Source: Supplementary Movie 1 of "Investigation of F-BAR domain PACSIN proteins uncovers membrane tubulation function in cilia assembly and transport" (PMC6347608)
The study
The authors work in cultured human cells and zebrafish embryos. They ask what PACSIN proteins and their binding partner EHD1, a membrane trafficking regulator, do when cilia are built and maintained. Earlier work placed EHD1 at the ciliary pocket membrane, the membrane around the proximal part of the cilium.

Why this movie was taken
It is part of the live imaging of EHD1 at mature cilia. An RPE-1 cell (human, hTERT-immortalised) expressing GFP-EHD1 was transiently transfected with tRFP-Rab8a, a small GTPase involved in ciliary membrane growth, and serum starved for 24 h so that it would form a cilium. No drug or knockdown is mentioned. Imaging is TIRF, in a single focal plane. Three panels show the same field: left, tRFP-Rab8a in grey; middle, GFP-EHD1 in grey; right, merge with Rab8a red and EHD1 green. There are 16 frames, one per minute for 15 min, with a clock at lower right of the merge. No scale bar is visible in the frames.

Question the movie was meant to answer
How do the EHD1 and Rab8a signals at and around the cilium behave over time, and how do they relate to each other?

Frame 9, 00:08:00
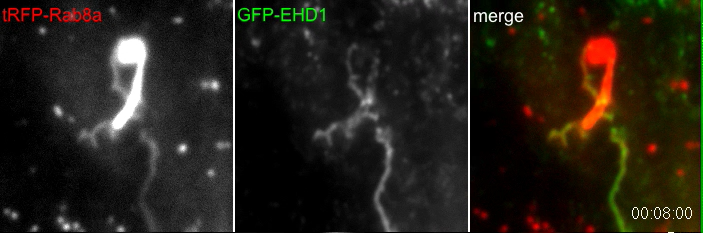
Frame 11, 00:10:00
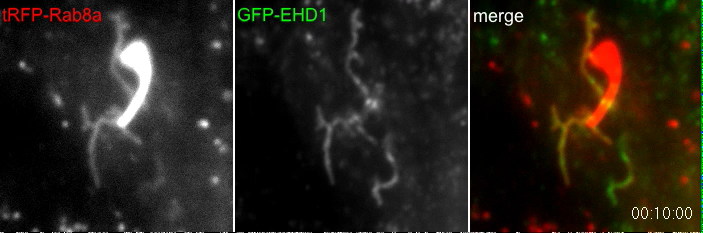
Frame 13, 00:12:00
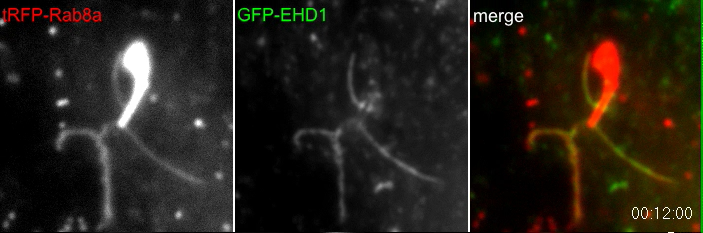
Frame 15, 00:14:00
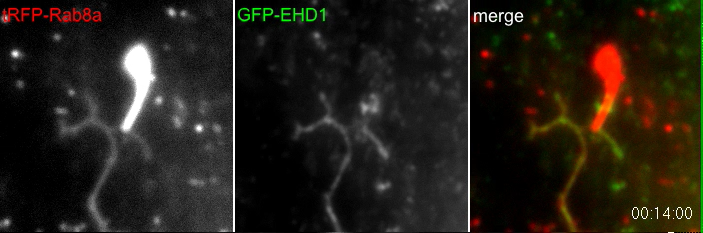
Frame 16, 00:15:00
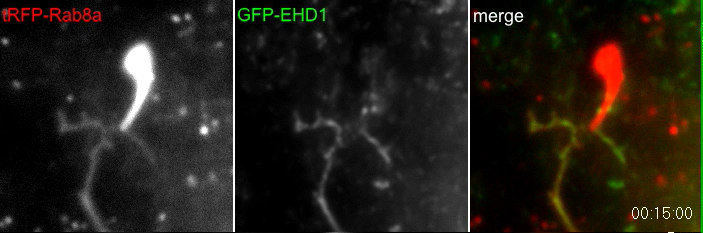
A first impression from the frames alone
An apparently severed pocket tubule loses Rab8a but keeps EHD1, becoming a lasting EHD1-only remnant. Seen: a thin beaded link at 7 min becomes a gap in both channels at 8 min. The distal piece crumples at 9 min, is slack at 10 min and is a stub from 11 min. Rab8a is present on it at 8 min, weak at 9-10 min and barely detectable from 11 min, while EHD1 stays easy to see to 15 min. Inference: separation could change membrane identity, for example if Rab8a needs resupply or continued activation from the pocket or cilium while the EHD1 coat is stable. Attached retracting tubules also lose Rab8a, so retraction or age could be the cause instead. If real, the pocket would release carriers that lack the ciliary GTPase.

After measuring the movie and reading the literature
Pinched-off ciliary tubule loses Rab8a before EHD1
In one cell, the one membrane tubule that clearly seems to break away from the base of the cilium loses most of its Rab8a signal in about three to four minutes while its shrinking remnant stays just as densely covered in EHD1, but one of three shortening tubules that still look attached does nearly the same, so the break may not be the cause.

Separation as the cause cannot be tested in this movie: there is one clear detachment in one cell, and one attached tubule speaks against it.

Tubules pulled from the membrane pocket around the cilium carry EHD1, a membrane-shaping ATPase, and Rab8a, a GTPase linked to ciliary membrane growth. The first reader saw one tubule apparently break off, lose Rab8a and persist as an EHD1-only stub.

The observation holds for 1 of 1 detached tubule. Rab8a above background falls from 50.6 at 7 min to 15.6 at 10 min and 8-14 afterwards, while EHD1 stays at 56-79. The ratio drops from 0.85 to 0.12-0.19; the same tubule had 0.46-0.85 earlier, so the first step of the fall is within its normal range and only the later values are clearly outside. The residue may be crosstalk. Bleaching and misregistration do not explain it. The neck thins at 7-8 min and is a clear gap at 9 min. EHD1 is kept per unit length only: the piece shrinks from 112 to 13 px.

The interpretation is partly supported. Of three attached tubules that shorten, one loses most of its Rab8a, one loses part and one keeps it. The upper-left tubule, whose EHD1 is continuous with the pocket, falls from 1.32 to 0.25 near its root with no loss of EHD1, after correction for the cilium's halo; the fall is uneven. The lower-right falls to 0.42. The left arm shortens and keeps 0.80-0.88. A long lower-left tubule keeps 0.93-1.54. So a break is not required, shortening is not sufficient, and a break may still complete the loss, since no attached tubule reached the stub's values. The chemistry is untested.

The paper marks the break in Fig. 3h, and both that panel and Supplementary Fig. 4f show the stub in EHD1 with little Rab8a at 12 min, without comment. The text stresses co-localisation. Supplementary Fig. 4h shows Rab8a tubules fragmenting, still Rab8a-positive within seconds, without EHD1. The nearest later work reports fast ciliary Rab8a exchange and Rab11 and Rabin8 leaving Rab8 tubules, not Rab8a leaving before EHD1.

What is left as new is a measured, unreported differential loss in two tubules of one cell. More detachments with matched attached tubules, or laser cuts, would settle the cause.

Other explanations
1. Separation causes the loss, because resupply or activation comes from the pocket or cilium: about 30%. For: fall starts as the neck thins, lowest ratios in the movie, two of four attached tubules keep Rab8a and one keeps part. Against: the attached upper-left tubule loses most of its Rab8a; 1 event only; the decisive cutting test cannot be run.
2. Age of the tubule: under 10% alone. For: the lost tubule is among the oldest. Against: left arm, seen from t6, is 0.78 at t15, though it shortened and regrew; upper-left falls within 4 min.
3. Bleaching, focus or TIRF depth, misregistration, display scaling: about 5%. Haze and puncta do not fade, attached tubules stay bright and EHD1 does not fall. TIRF angle was set separately per channel, so a small depth effect remains possible.
The next two concern what the object is and can hold together with the above.
4. Still joined by a neck out of plane or below detection: about 25%. Single plane; the authors call it a break.
5. Stub from t11 is another EHD1 endosome: about 10%. Traced length falls from 77 to 30 px in one minute, but the stub lies on the t10 path and Rab8a had already fallen to 0.28 by t10.

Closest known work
PMC6347608 (source, opened) is nearest: same cell, same break, Rab8a-positive tubules that fragment. Left as new: Rab8a is lost from the remnant while EHD1 density is kept, and one attached tubule does likewise.
PMC11980590 (opened passages): Rab8 on long tubules needs Rab11, Rabin8 and EHD1; Rab11 and Rabin8 leave new Rab8 tubules; ciliary tRFP-Rab8a recovers with half-times of about 25-50 s (mobile fraction 0.26 in one line). Same cell type; differs in that Rab8 is the one that stays.
PMC6281616 (opened passages): purified EHD1 forms scaffolds that thin and cut tubes; no Rab8 found.
PMC7199855 (opened passages): Rab8/GRAF/WDR44 tubules, partial EHD1 overlap; no loss after detachment in passages read.
PMC7239482 and PMC4214196 (titles and openings only): tubules breaking from endosomes; EHD1 and GRAF1 in vesiculation.
Nine searches of open papers found no report of Rab8a leaving a severed pocket tubule before EHD1.

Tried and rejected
Bleaching, focus and misregistration: tested, not sufficient. Halo as the cause of the upper-left loss: my first measurement was biased; a curved background with mirror nulls kept the fall. Lower-left network as a second severed tubule that keeps Rab8a: rejected as a clean control because a Rab8a link persists. Movie 6 as a replicate: no Rab8a. A check printed nothing and was redone as checks. Waypoints were placed by hand on EHD1, and values come from compressed 8-bit display frames, so ratios are relative.

